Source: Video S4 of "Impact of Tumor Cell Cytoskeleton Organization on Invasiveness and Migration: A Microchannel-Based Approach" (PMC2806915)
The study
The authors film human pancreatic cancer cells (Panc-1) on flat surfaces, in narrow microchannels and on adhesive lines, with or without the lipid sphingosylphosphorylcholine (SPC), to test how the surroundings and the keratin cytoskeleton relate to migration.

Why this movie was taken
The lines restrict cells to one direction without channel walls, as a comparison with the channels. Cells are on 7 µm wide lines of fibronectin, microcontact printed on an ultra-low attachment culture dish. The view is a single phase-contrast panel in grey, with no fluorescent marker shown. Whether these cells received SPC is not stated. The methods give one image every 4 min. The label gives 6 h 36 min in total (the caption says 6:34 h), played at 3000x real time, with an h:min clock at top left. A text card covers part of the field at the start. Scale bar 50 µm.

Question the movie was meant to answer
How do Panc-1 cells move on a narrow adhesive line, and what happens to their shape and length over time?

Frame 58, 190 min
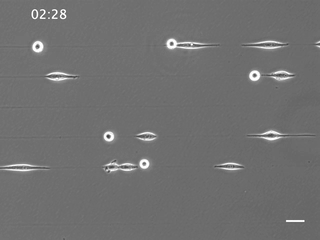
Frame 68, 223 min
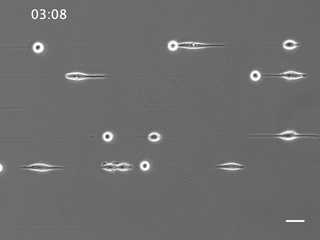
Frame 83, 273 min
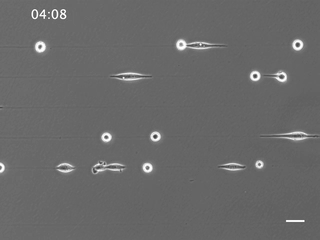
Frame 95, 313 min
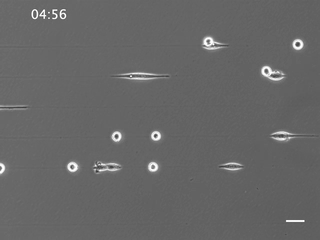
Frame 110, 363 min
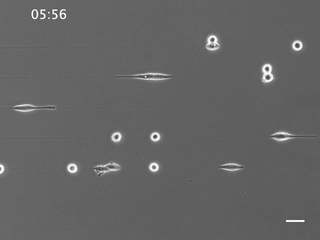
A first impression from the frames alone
A shared nudge near 04:20-04:48 moves the long-rounded cells but not the recently rounded ones. Frames: in this window the outward upper-line cell (round since about 02:12), the left fourth-line cell (round since about 01:08) and the bottom-line cell that was round from the start all shift the same way along their lines; the first then appears to leave its line. The right fourth-line cell (round since about 03:08), the upper-right cell (since about 03:20) and the newly rounded bottom-line cell hardly move. Most movers resettle and hold their new position. Inference: a brief change in medium flow may have acted as an accidental detachment assay, showing that residual anchorage weakens over hours after rounding rather than vanishing when the cell rounds. The order fits time since rounding, but only about six cells are involved.

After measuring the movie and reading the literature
Some rounded cells slip downstream almost together
Five of eight round cancer cells on sticky lines shifted the same way within about 50 minutes, along a slow current present before and after, and although some of them had become wobblier first, two others stayed firm for over three hours, so time since rounding alone does not explain who moved.

Many Panc-1 cells on the fibronectin lines end as bright balls. The first reader saw older balls move together near 04:20-04:48 while fresh ones stayed, and read this as a flow pulse revealing slow loss of anchorage.

What cannot be tested comes first. No floating particle crosses the field between 04:16 and 04:36, so the flow at the moment of the slips is unknown, and no anchor is resolved.

The movement is real. Five of eight tracked balls shift to the right in or around this window, and three hardly move. The left fourth-line ball steps 6 px (17 um) in one interval and holds; the upper-left ball slips 12 px over the same and the next interval and leaves by 04:44. The bottom ball only creeps, from about 03:00 to the end. The other two movers each lie against a shortening neighbour. Two firm balls and a spread cell rule out stage drift. The clustering survives when every tracked cell is counted (two-frame p = 0.003), though one-frame tests are weaker (0.06 for all eight). A shared trigger is therefore possible.

The dish was not still otherwise. Six tracks of floating cells and debris, 14 steps, all run to the right, 13 of them at 0.43-1.28 um/s, at four times from 02:04 to 05:32. One ran at about 1.1 um/s at 03:36-03:48 without a slip of the free balls. Slips are thus simply downstream. The drag is below 1 pN by a Stokes estimate, so only an almost free ball would move (inference).

The age argument is partly borne out. Anchorage did outlast rounding: the fourth-line ball held for about 190 min. In three of four movers tested, the wobble rose before the slip, in favour of loosening with time. But the two firm balls that could be followed kept a small wobble and stayed within 0.2-0.3 px until 192-196 min after rounding, beyond the age at which the upper-left ball slipped (about 140 min). The oldest ball never left. Loosening is therefore something some cells do, not a rule set by hours since rounding, and the rise in wobble could also be the cell's own activity.

Figures 3 and 4 of the paper plot speed and length changes on lines and show none of this. Jumps on tether failure are known in neutrophils, and residual fibres and stochastic release elsewhere. The likely account is loosely held balls in a slow current, with a shared trigger possible but unproven.

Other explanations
1. A brief shared trigger (flow surge or knock) acting on cells whose anchorage differs for reasons other than age, about 35%. For: clustering p = 0.002-0.003 (two-frame), A leaving within 12 min, A's 1.28 um/s at f92-93 the fastest seen. Against: one-frame tests are weak (0.06-0.11); a floater ran at 1.03-1.12 um/s at f75-78 with no jump above 2.7 px; F and G show nothing. No tracer at f85-90.
2. The reader's full account: flow pulse plus weakening of anchorage with hours since rounding as a general rule, about 12%. For: clustering; wobble rises in A, B, C; the fresh cells F, G, H held at 04:28. Against: F and G did not loosen in 192-196 min (2 of 2), E's wobble did not rise before its slip, and the oldest cell C only crept and never left. E also slid about 15 px at f43-54 soon after first rounding, but with short processes at f50-51, so it was not fully round.
3. Neighbours pulling or pushing. Likely for D and E, 2 of 5 movers, about 80% for those; under 10% for A and B, which touch no neighbour.
4. Active crawling or blebbing of rounded cells, about 8%. A moved about 80 px upstream before f54 and B shows small blebs at its slip; the rise in wobble could be activity and not loosening.
5. Stage or registration shift: excluded by F, G and a spread cell.

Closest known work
Nearest opened: PMC4928115 (passages): rolling neutrophils in applied shear jump forward when a load-bearing tether breaks. Same: sudden downstream step. Differs: selectin tethers, 10 dyn/cm2, tethers resolved. Left as new: only an unplanned example in rounded Panc-1 cells on fibronectin lines, with the tether unseen.
PMC6857480 (opened, passages): review; bonds break stochastically under load and waiting time matters. Same: delayed release at constant load. Differs: much larger stresses, attached spread cells.
PMC10165398 (opened, passages): HeLa rounding in Accutase or mitosis leaves retraction fibres. Same: residual anchors after rounding. Differs: minutes, enzyme, no flow.
PMC10104879 and PMC9106588 (not opened, abstracts): adhesion falls at mitotic rounding. PMC12014391 (not opened, abstract): tumour cells differ in adhesion strength.
No paper found in the searches measured anchorage against hours since rounding; the searches were few.

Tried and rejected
A background-texture drift estimate failed its own 1 px test (returned 1.78 px) and was dropped for fixed cells. My first clustering test used three cells chosen after the fact; repeated on all eight it still held for two-frame sums, so I raised the chance of a shared trigger. A first view that wobble was only a fixed cell trait was wrong: it rises in A, B and C. Step correlations between cells were few and weak: 6 pairs below p = 0.05, uncorrected, one of them B with the firm cell G in y (r = 0.45). A low-threshold search found no usable tracer at f85-90, while finding the floaters at f80-84 and A at f92-93.

